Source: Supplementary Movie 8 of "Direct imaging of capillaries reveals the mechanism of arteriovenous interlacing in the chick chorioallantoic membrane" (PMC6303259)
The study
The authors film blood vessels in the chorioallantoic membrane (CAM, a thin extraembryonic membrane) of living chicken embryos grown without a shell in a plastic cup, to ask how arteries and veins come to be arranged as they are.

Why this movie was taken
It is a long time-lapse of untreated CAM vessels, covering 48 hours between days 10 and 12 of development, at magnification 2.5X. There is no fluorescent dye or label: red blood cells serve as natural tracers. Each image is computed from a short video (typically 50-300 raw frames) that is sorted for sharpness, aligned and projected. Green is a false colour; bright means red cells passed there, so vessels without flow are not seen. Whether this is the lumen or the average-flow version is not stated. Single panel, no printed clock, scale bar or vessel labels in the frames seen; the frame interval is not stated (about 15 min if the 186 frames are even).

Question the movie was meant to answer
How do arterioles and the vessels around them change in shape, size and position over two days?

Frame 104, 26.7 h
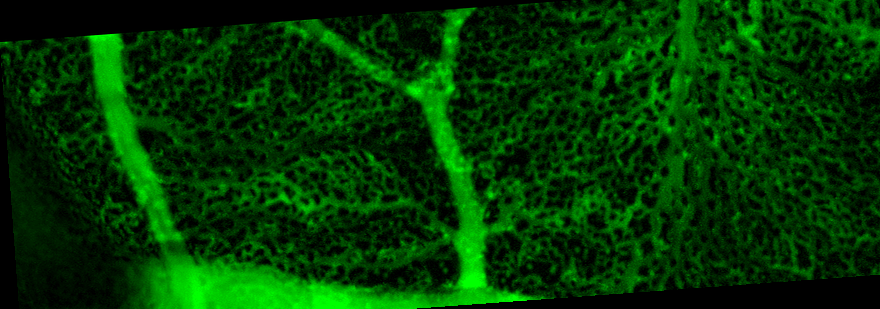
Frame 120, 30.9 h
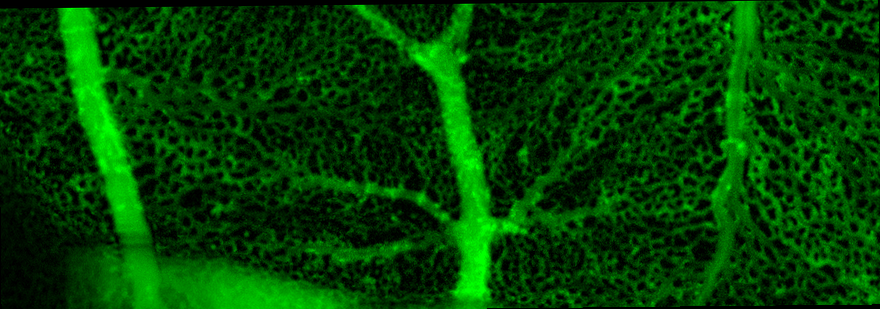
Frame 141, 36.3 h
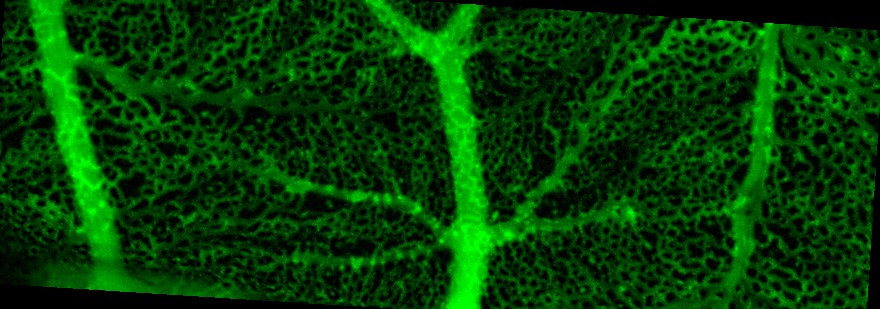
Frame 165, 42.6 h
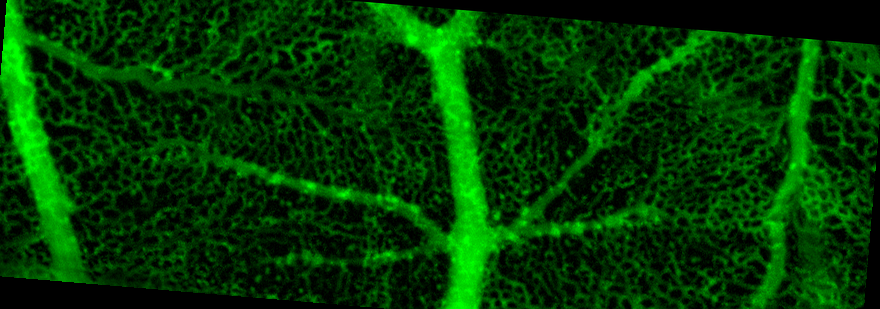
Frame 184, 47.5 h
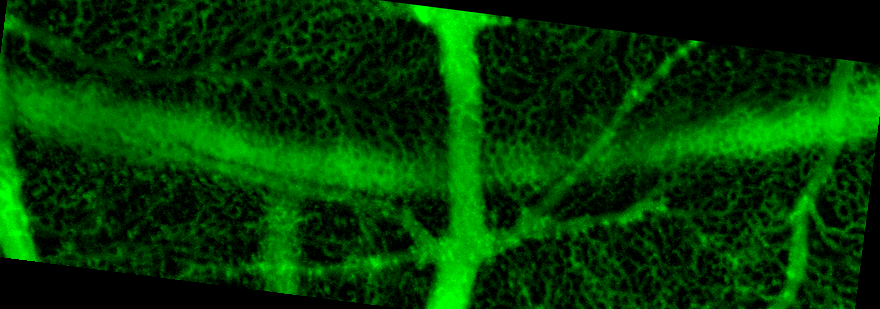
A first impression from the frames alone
All four flank branches leave from one short node near the base, leaving a long branchless stem. Seen: feeders at the base at 26.7 h become two branches on each flank by about 30 to 36 h, all leaving from nearly the same swollen level. The long stem up to the fork gains no lasting branch although capillaries lie along both sides. The base was already uneven, with small side bumps, at about 15 to 19 h. Inference: the stem may have lost its side connections as it left the sheet, leaving only attachment points at the base and fork through which flow could be recruited. Branch positions would then be set by where detachment spared connections and not by local demand. Alternatives are a pressure effect at the root or chance.

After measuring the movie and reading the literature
Side branches cluster where twig was wider earlier
In one small artery of a chick embryo membrane, all the new side branches came from one short level that had been wider and more joined to neighbouring capillaries hours earlier, but three arteries checked in two other movies branch at several levels, so this is not a general rule.

The twig is a small arteriole rising from a larger feed vessel, and only this one twig could be followed here. The reader's observation holds. From about 25-27 h faint feeders appear on both flanks, and by 30-36 h they are branches leaving one short level. The stem above, up to the fork, gains no lasting branch. The level sits about 0.3 of the way up the stem. The count of four overstates independence: the right pair shares a stalk and the left pair almost converges. As two to four origins, the chance of such clustering is about 0.19 to 0.004, chosen after the fact (the two-origin figure is arithmetic).

The tests the mechanism needs mostly did not support it. Depth cannot be read from these images. A test for a flat profile at the base came out opposite, though it is unreliable. The stem was not seen to lose connections: contact was already low when first measurable, and it matches the surrounding sheet.

What was seen is an earlier mark. At about 11-20 h, before any flank branch, the basal stretch was 25-29 px wide with side teeth; the neck was 12-16 px and the stem 16-20 px. Side contact was 0.10-0.36 at the base and 0-0.06 on the stem, with sheet controls mostly under 0.1. The contrast was weak at frames 30-36, and teeth at the upper end of the wide stretch faded without making branches.

Other movies narrow the claim. None of three arteries examined branches from a single level. In one Movie 1 twig a widened tip foot became a node of opposed branches above a bare stretch. In the other, a branch rose from a smooth narrow stretch.

The source paper states that flat, wide segments bear in-plane sawtooth collaterals which become vertical chimneys on delamination, but places them distally. I opened Figs 2 and 4 and read the other captions. A later CAM study describes established vessels with few side branches that sink while mesh partly re-forms above them (PMC8669669), so a bare stem is expected. What remains is small: in one twig, a wide proximal stretch foreshadowed the branch node. Flow and chance are not excluded. Scoring width and side contacts before branching in many twigs, with depth imaging, would decide.

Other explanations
1. Local flow or pressure selects the level. For: branches fan into the beds between the twig and its two flanking presumed veins. Against: does not by itself explain the earlier widening. Flow was not measured. Probability 0.3; it may act together with the leading explanation.
2. Chance: with two to three independent origins p is about 0.03-0.19, chosen post hoc. Probability 0.2.
3. Projection artefact: vertical connections on the stem are invisible in plan view, and beads on the stem fit the paper's chimneys. The absence of lasting in-plane branches is real; the absence of all connections is not shown. Probability 0.05 that the clustering itself is an artefact.

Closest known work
PMC6303259 (opened, source): same wide in-plane segment with collaterals against a narrower tube with chimneys; differs in that its wide segment is distal and is not linked to later permanent branches. PMC8669669, Coalescent angiogenesis (opened, passages): CAM imaging over 33 h; capillaries fuse into a vessel 'with few side branches' that sinks slightly while mesh is partly re-established above it. That accounts for a bare stem beside capillaries; the passages read do not report basal nodes or branch spacing. PMC9250258 (not opened, abstract opening only): periarterial capillary-free zone in the retina. Left as new: only that, in one twig, a wide proximal stretch with side contacts preceded the branch node.

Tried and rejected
Flat-top profile of the base: failed, opposite in sign, judged unreliable. Stem depleted below sheet background: rejected, it only matches it. Stem seen to lose connections: not shown, contact already 0.00-0.05 in frames 30-43. Four independent origins: rejected. A single basal node as a rule: rejected, 0 of 3 arteries in Movies 1 and 5. The 'base' printed by a check for frames after 113 is node width, not the vessel base, and was not used.

